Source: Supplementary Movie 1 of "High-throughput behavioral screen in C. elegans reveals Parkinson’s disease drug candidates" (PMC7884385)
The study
The authors build an automated imaging and machine-learning workflow that scores body postures of adult C. elegans in liquid, and use it to test drugs. Their model is RNAi knockdown of bcat-1, the worm counterpart of BCAT1, a branched-chain amino acid transferase gene they had earlier linked to Parkinson's disease.

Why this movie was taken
It shows the kind of 30 s recording on which the movement assay is based. Worms fed control RNAi (empty vector; left, grey label) or bcat-1 RNAi (right, red label) were filmed on day 8 of adulthood, in liquid (M9 buffer), in one round well per panel. The study feeds RNAi from adulthood to neuronal RNAi-sensitive worms; the exact strain here, and whether drug vehicle was present, are not stated. No fluorescent marker: contrast is inverted, so worms are white on black. Wells may also contain debris or progeny. The printed clock runs from 0 to about 30 s. No scale bar.

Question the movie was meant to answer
Do the postures and movements of worms in liquid differ between control and bcat-1 RNAi, and if so how?

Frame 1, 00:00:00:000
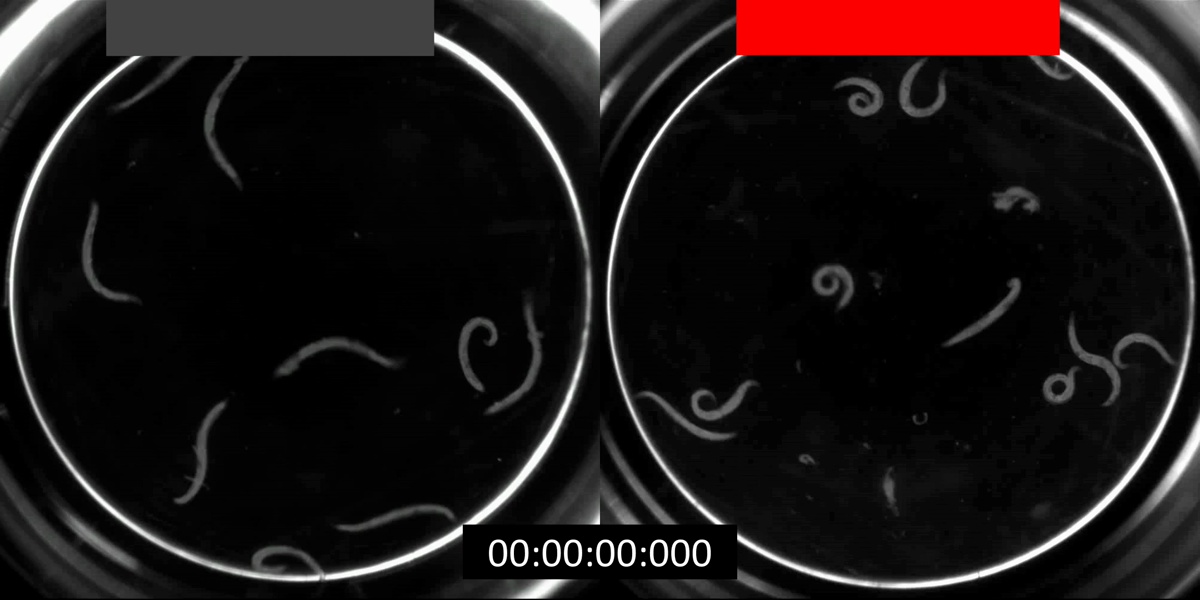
Each worm is a swimmer driven by a small motor circuit: cholinergic motor neurons contract body-wall muscle on one side while GABAergic neurons relax the opposite side. In liquid, healthy young adults alternate dorsal and ventral C-shaped bends at roughly one to two per second, and dopamine is among the signals that tune this gait. BCAT-1 transfers amino groups from leucine, isoleucine and valine, the first step in their breakdown. The experiment asks whether lowering it, in worms whose neurons respond to RNAi, disturbs this motor output by day 8 of adulthood, when some age-related decline is also expected.

At time zero, most control worms hold open, shallow C or S bends, as expected at different phases of swimming; one has a hooked end and another is looped at the well edge. Blurred tips on some bodies suggest that they are moving, although tilt out of focus could do the same. Among bcat-1 RNAi worms, several are wound into spirals or closed rings, consistent with bending that is excessive or poorly terminated, while others remain open or nearly straight. Both groups can curl, so the contrast is one of proportion. A single frame cannot tell a sustained coil from the peak of a deep bend.

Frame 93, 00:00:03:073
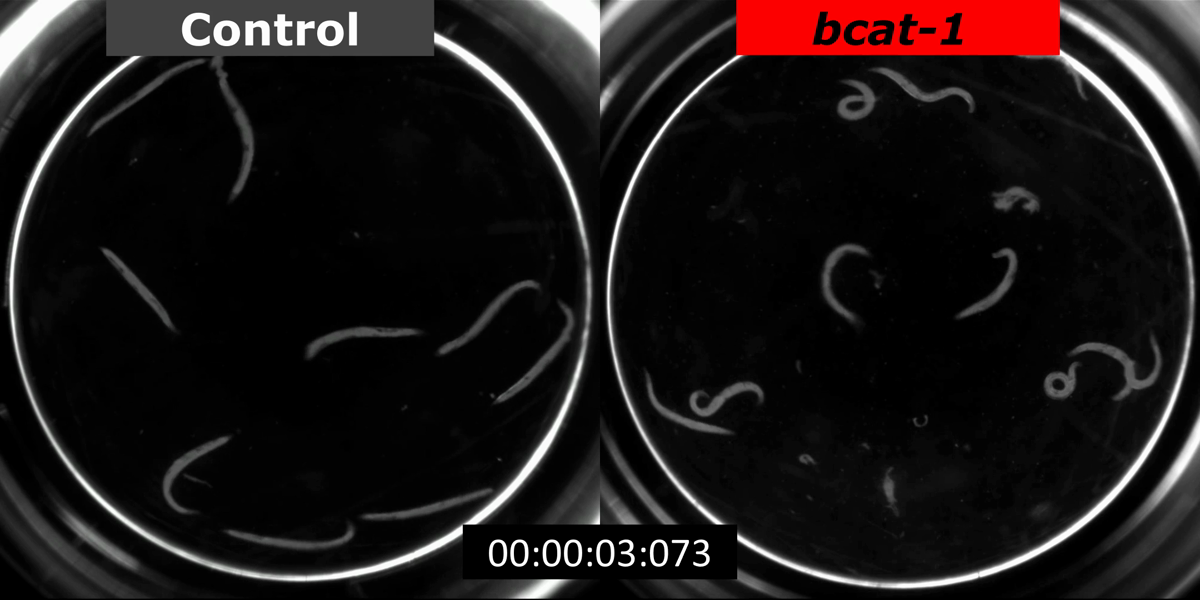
The control worms keep alternating bends along the whole body, while several bcat-1 RNAi worms hold a bend for seconds. The mid-well control worm swings from an arch through nearly straight to an opposite U, and the hooked control worm opens within about a second, so its curl was brief.

In the bcat-1 group, the central spiral stays wound for nearly 2 s, loosens into a loop near 2 s, then opens into S and C shapes. A spiral at the well top stays wound for the whole 3 s, and the small ring on the right barely changes. The left-hand worm keeps one end curled throughout, although its other end folds over within the first 1.3 s. Another worm tightens into a ring and later releases it. Others still bend actively.

Because coiled worms can uncoil and bend again, irreversible paralysis does not explain those bouts. Probably the circuit fails to switch contraction to the opposite side on time; altered dopamine, GABAergic inhibition or stretch feedback are possible causes, none tested here.

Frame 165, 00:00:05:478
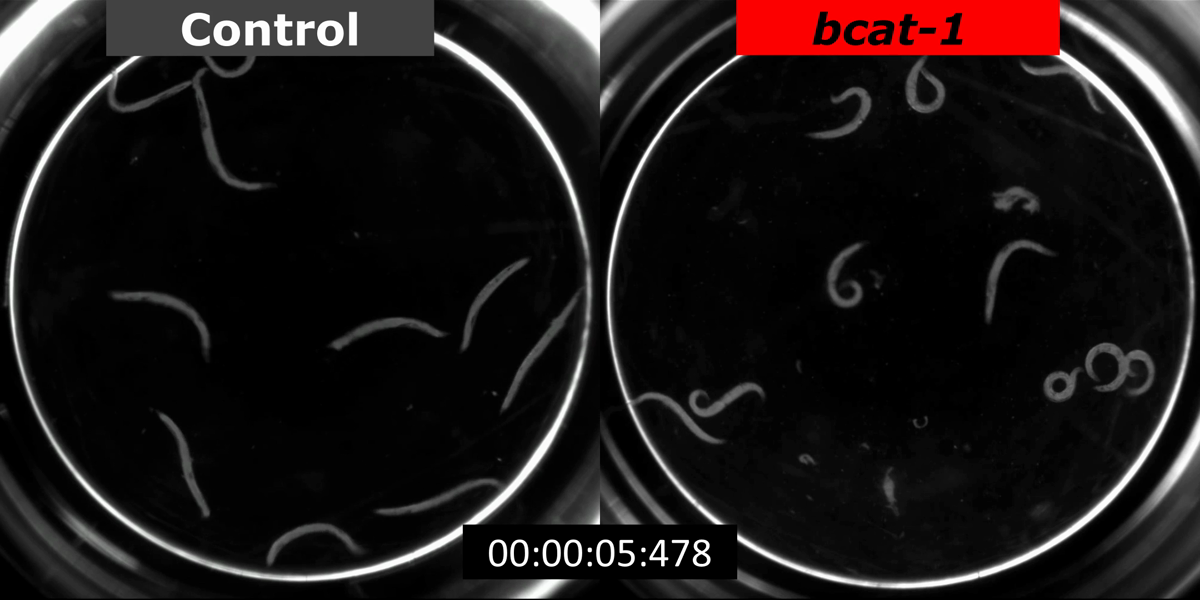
The bcat-1 RNAi worms move in and out of coils, which points to faulty timing or balance of bending rather than a general loss of muscle force. The central worm straightens at about 3.5 s but returns to a C on the same side, then winds into a hook by 5.5 s. Near the well top, the worm that had been spiralled since the start unwinds while its neighbour goes from an S-wave to a closed loop held for roughly 0.8 s. In the right-hand cluster, one worm forms a ring for about a second, opens, then curls again as its neighbour coils. Not every worm coils: the one beside the left-hand hooked worm alternates steadily, though slowly, at about 1.6 s per cycle.

Control worms also bend deeply but reverse: the lower-left one goes from a deep C through straight to an opposite C within about 1.2 s.

Repeated same-side bending probably reflects excess excitation or weak inhibition on one side, although brief opposite bends could be missed. The persistent ring still has not released, so rigidity, paralysis or death remains possible for it. The left-hand hooked worm has not released either, but its free end moved earlier, so its fault is probably regional.

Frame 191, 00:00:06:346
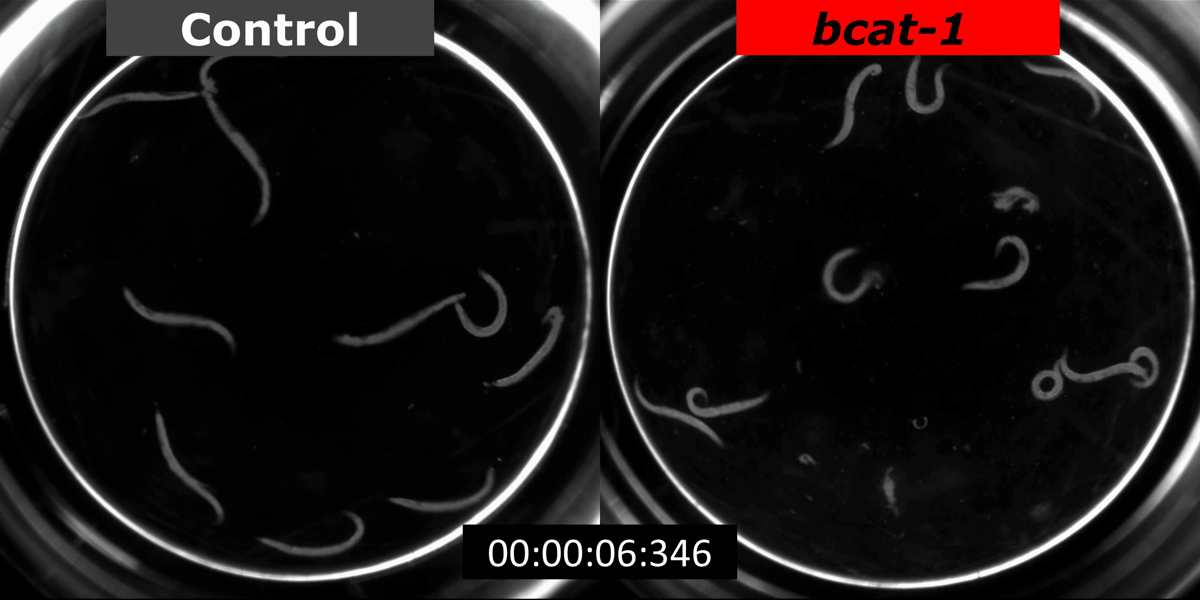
The bcat-1 RNAi worms can still switch bending sides, but unevenly: the worm right of mid-well passes from a hook through an S to a hook of opposite curvature in about 0.9 s. This weakens my earlier one-sided explanation as a general account, since both sides of this worm's body can contract.

Release from a coil varies. The central worm holds its hook for over 0.7 s, then opens to a C still bent the same way. The closed loop near the well top relaxes only to a U, while the middle ring in the right-hand cluster opens quickly into an S. Its neighbour stays coiled, and the persistent ring remains shut. The left-hand worm keeps one end curled, but its free half straightens between about 5.8 and 6.3 s after holding one bend for over 4 s.

Control worms reverse more regularly: the left mid-well worm flips from arch to U in about 0.4 s, then begins returning through an S. One right-hand control worm curls into a deep hook, so bend depth alone does not separate the groups. Probably bcat-1 knockdown makes bend termination unreliable rather than abolishing alternation.

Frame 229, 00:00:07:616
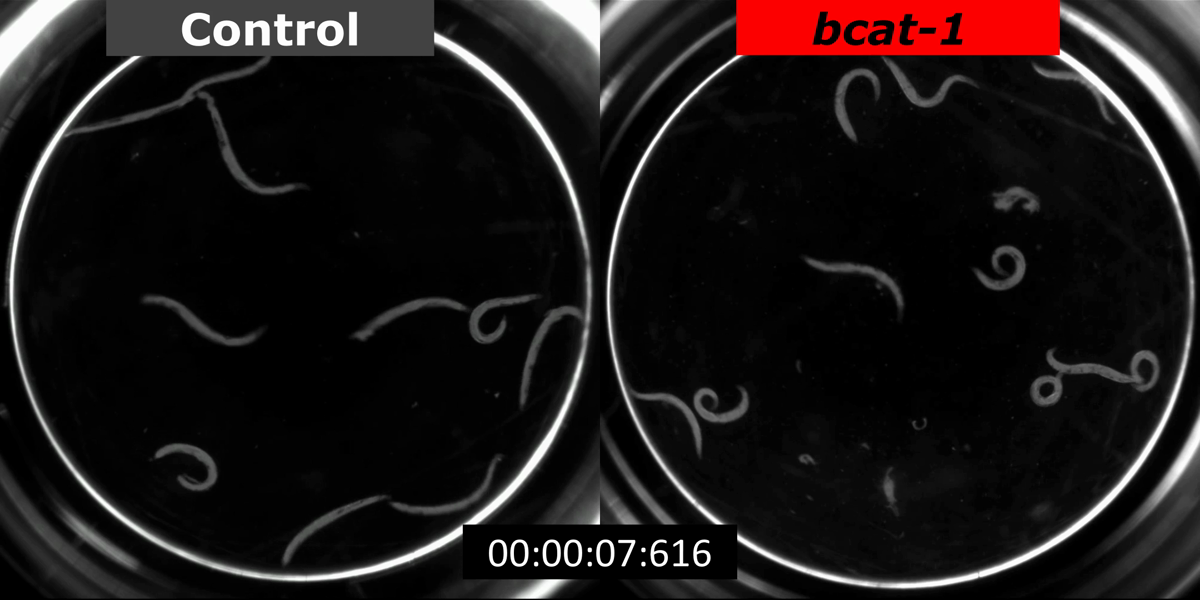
The bcat-1 RNAi circuit can recover rhythmic bending after a coil. The central worm opens its C, nearly straightens, then alternates between opposite shallow bends between about 6.8 and 7.6 s, close to the pace of the left mid-well control worm, which goes from one arch to the next in about 0.9 s. Its pattern generator and muscles therefore still work, suggesting intermittent failure rather than a fixed deficit.

Elsewhere, the worm right of mid-well tightens from a hook to a coil and stays wound for roughly 0.8 s, while the persistent ring remains shut.

The left-hand worm keeps one end curled, but its free half completes a switch, from one bend to the opposite one, by about 7 s. Hand-over therefore works in one half of this body while the other stays contracted; poor relaxation of one region is a good guess, though contact with its moving neighbour could contribute.

Controls also curl: the lower-left worm holds a hook for about 0.8 s, so a sub-second hold is not specific to bcat-1 knockdown. Recurrence and multi-second persistence are more informative.

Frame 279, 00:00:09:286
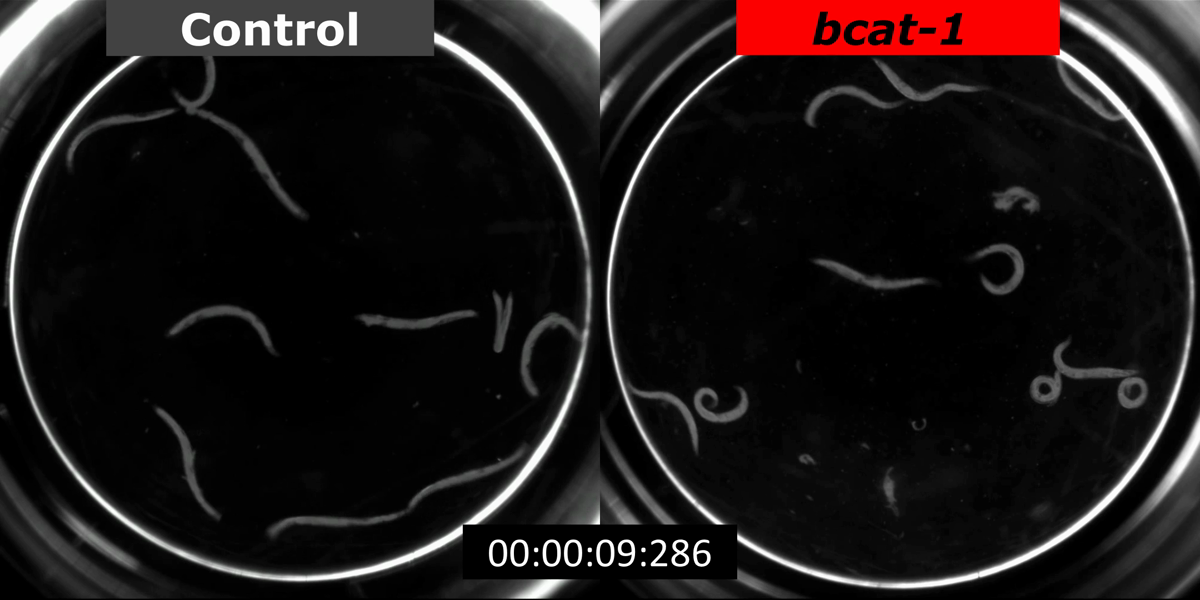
The bcat-1 RNAi worms differ most clearly here in how long they take to leave a coil. The worm right of mid-well, wound since about 6.8 s, loosens from spiral to closed ring by 8.4 s and opens to a C only by 9.3 s. The well-top hook lasts over a second before broadening, and a right-hand cluster worm unwinds by 8.15 s but is a ring again by 8.7 s. Gradual opening fits slow relaxation or delayed opposite-side drive, though posture cannot distinguish them.

The central worm keeps alternating, supporting intermittent failure, while the persistent ring and left-hand curl remain.

Controls coil too, but leave sooner. A right-hand control worm, hooked since about 7.2 s, winds into a closed ring at 7.9 s, reopens from 8.15 s and is an open S by 8.4 s. The lower-left control opens its hook within about 0.3 s and resumes alternation; the bottom one holds a hook for roughly 0.9 s, then straightens. Another control, at the right edge, stays bent one way for about 1.7 s, perhaps through wall contact. Neither tight coiling nor persistence alone separates the groups; a tight coil that also lasts for seconds is the stronger distinction.

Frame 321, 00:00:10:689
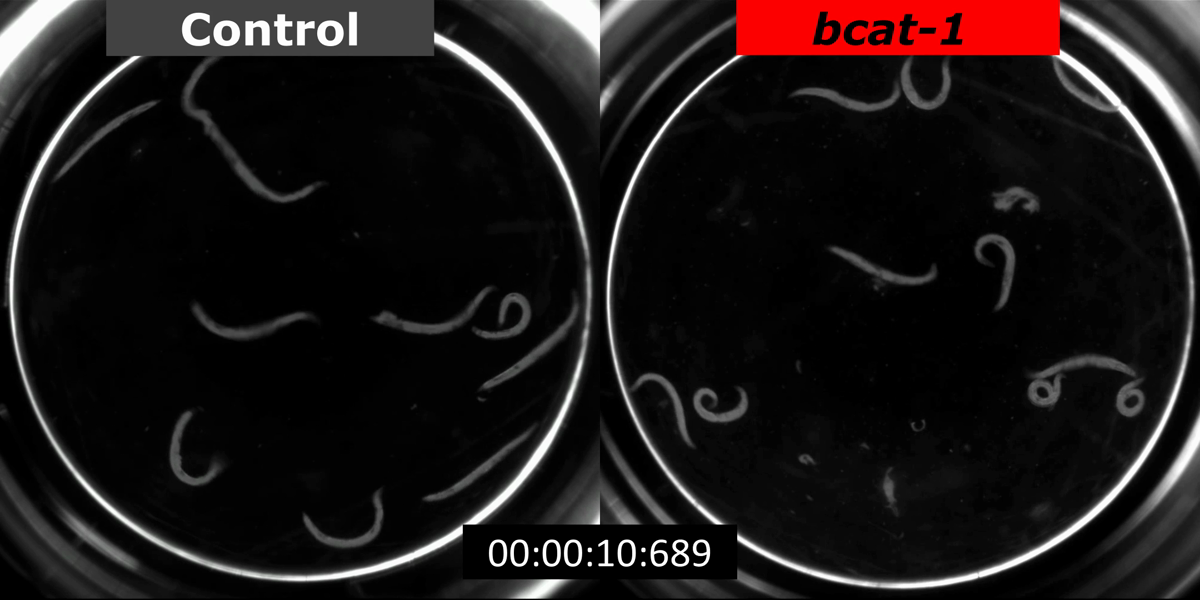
Coiling recurs within the control group: the right-hand control worm that had ringed earlier unfolds from a tight V to an open S by 9.75 s, then winds through a hook into a spiral by 10.4 s and is still wound at 10.7 s. Tight coiling and its recurrence in one worm are therefore weak distinctions; how long each coil lasts still matters. The right-edge control worm I suspected of being held by the wall straightens by 9.75 s, so its bend was releasable.

Among bcat-1 RNAi worms, the one right of mid-well nearly straightens by 10.0 s but hooks again toward the same side within 0.4 s, now with its other end, suggesting renewed biased drive rather than one slow relaxation. The central worm alternates at about 0.7 s per cycle, close to the left mid-well control, so its rhythm generator still runs fast. Both cluster rings stay closed, while the worm between them flips from U to arch in about 0.3 s. The left-hand curl persists as its neighbour moves away, making contact a less likely cause.

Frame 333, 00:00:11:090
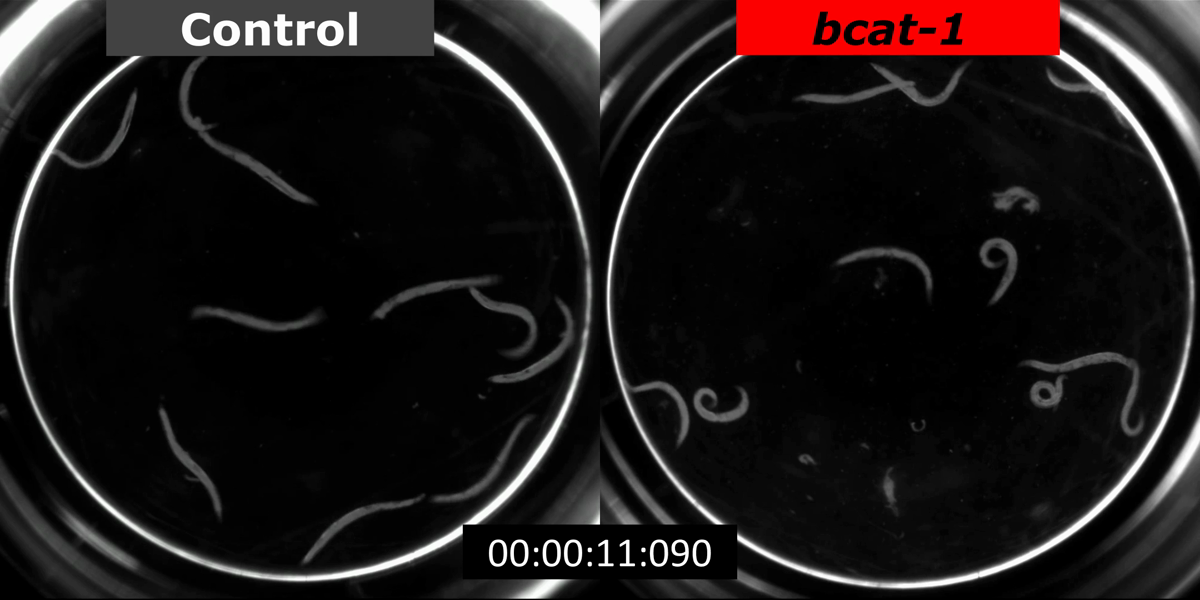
The control worm that wound into a spiral now ends that bend promptly, which supports coil duration as the distinction. It loosens to a hook by 10.8 s, to a U by 10.95 s and to an open S by 11.1 s, so the spiral lasted under about half a second. The bottom control worm shows normal hand-over between sides: its U first reverses at one end, passes through an S and becomes an arch, consistent with a bend travelling along the body as successive segments switch.

Among bcat-1 RNAi worms, the cluster ring nearer the wall unrolls, mostly after 10.95 s, but keeps a hooked end, so release is incomplete along its body. The other cluster ring stays shut, the worm right of mid-well tightens its hook slightly, and the left-hand curl persists. Meanwhile the central worm flips from U to arch within 0.4 s. Probably switching fails in some worms or body regions while the rest of the circuit works.

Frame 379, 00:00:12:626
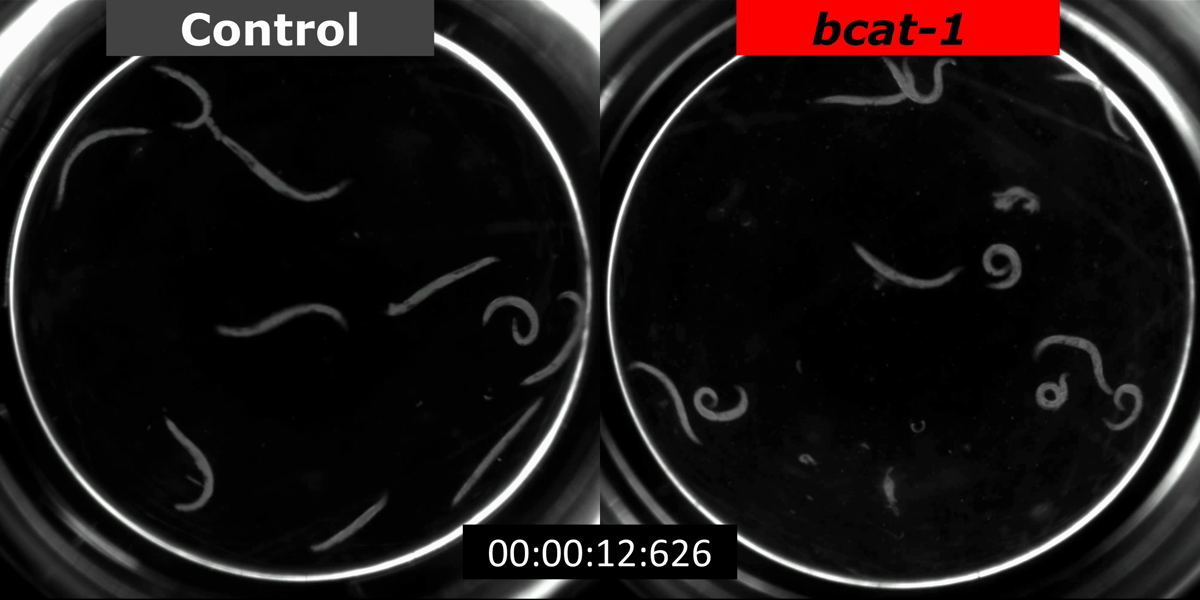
Both groups can re-enter a coil after opening, so recurrence alone separates them less well than I suggested. The right-hand control worm that left its spiral straightens by 11.36 s, folds into a V, then hooks progressively until it is nearly a spiral again at 12.6 s. Its neighbour and the left mid-well control keep alternating, the latter going from arch to U in about 0.3 s.

The bcat-1 RNAi worms still show more prolonged bends. The worm right of mid-well winds slowly from hook to spiral and has now stayed curled for over 2 s, which fits continuing drive or poor relaxation on one side. The cluster worm nearest the wall, which had unrolled, re-hooks by 11.6 s and tightens toward a ring, while the other ring stays shut. The left-hand curl looks the same before, during and after its neighbour swings against it, so contact probably does not cause it.

The central worm alternates at about 0.8 s per cycle, again pointing to a deficit that varies between animals and over time.

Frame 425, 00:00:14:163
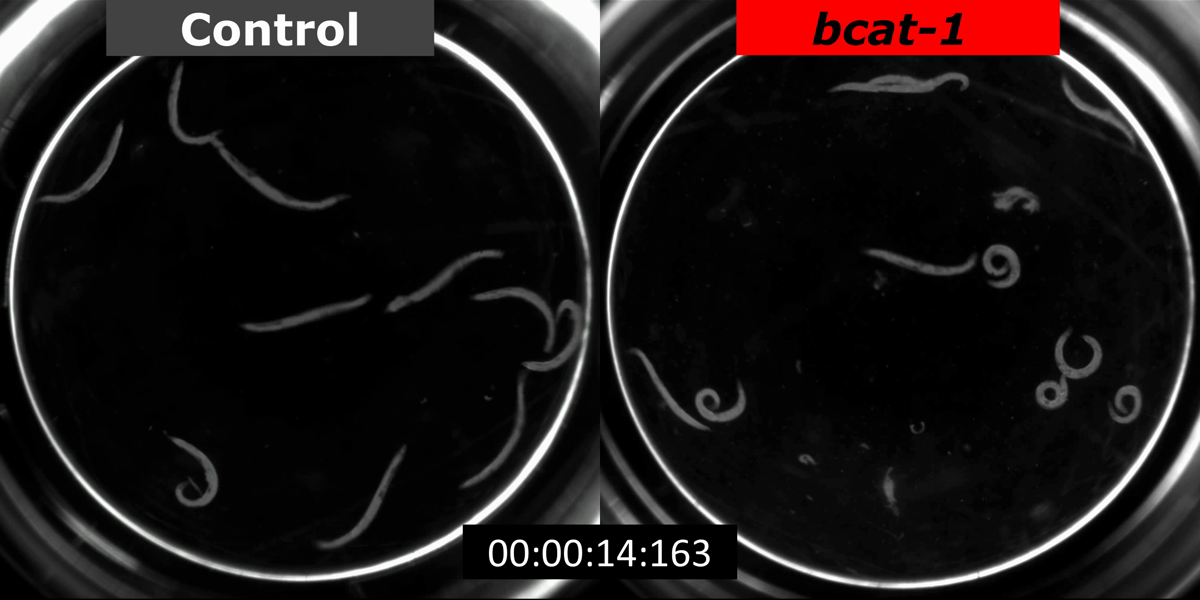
The contrast in bend release is clear over this interval. The right-hand control worm that had nearly re-formed a spiral unwinds to a hook by 12.9 s, straightens by about 13.4 s, takes an opposite U by 13.9 s and arches back by 14.2 s, so its opposite-side drive can end a deep bend. The bcat-1 RNAi worm right of mid-well instead remains a spiral, extending its curled bout to about 3.7 s.

In the bcat-1 cluster, the wall-side worm tightens into a spiral, while the middle one closes from an S almost to a ring within about 0.5 s. Such quick winding suggests that contraction is intact and that bend termination is more at fault. The central worm still alternates at roughly 0.8 s per cycle, even while its tip approaches the coiled neighbour.

Controls are not uniformly fluent: the worm beside the left mid-well swimmer bends mainly in one half, its blunt-looking end staying almost fixed, possibly from ageing or attachment. Regional stiffness is therefore not unique to bcat-1 knockdown.

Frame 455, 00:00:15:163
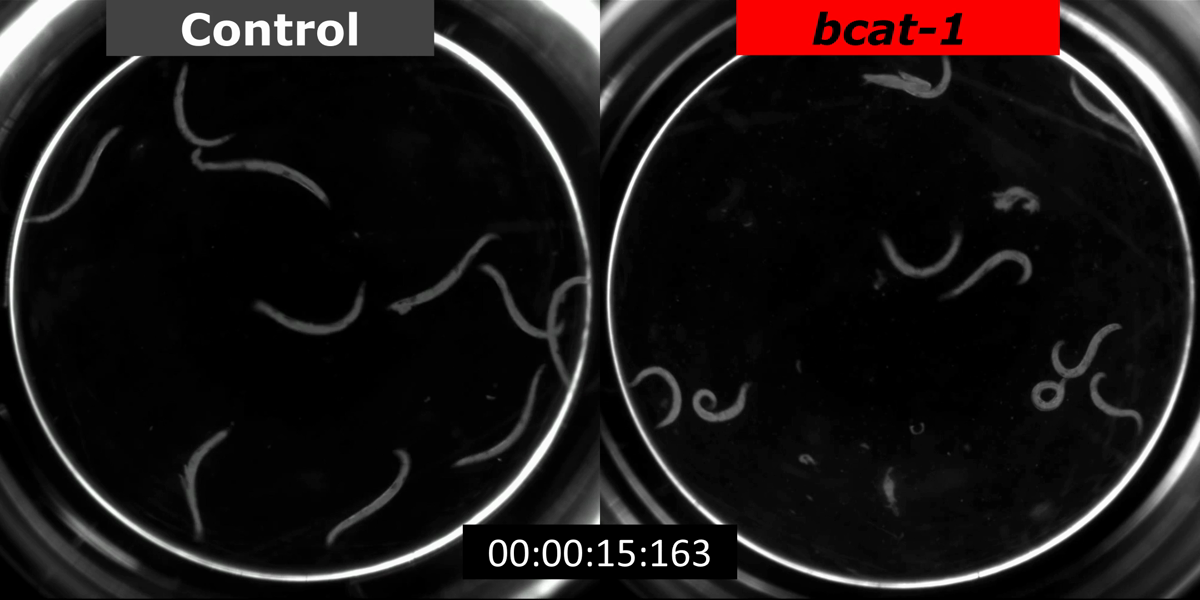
Three coiled bcat-1 RNAi worms recover opposite-side bending almost together. The worm right of mid-well loosens from spiral to ring by 14.5 s, then to a hook by 15.0 s and an S by 15.2 s, ending a bout of about 4.5 s. The wall-side cluster worm also unrolls into an S, and its middle neighbour opens likewise. Their S shapes imply that part of each body now bends the other way, so opposite-side drive has probably returned, beyond simple relaxation. The shared timing may be chance or a common mechanical cue; no stimulus is visible. The smaller ring and left-hand curl persist.

Meanwhile the central worm, which had been alternating, stays bent to one side for the whole second, deepening to a hook and then widening to a U. This lapse supports intermittent failure within one animal.

Controls hold bends too: one right-hand worm deepens its arch for about 0.8 s, but then reverses within 0.2 s. The left mid-well control completes a cycle in about 0.9 s.

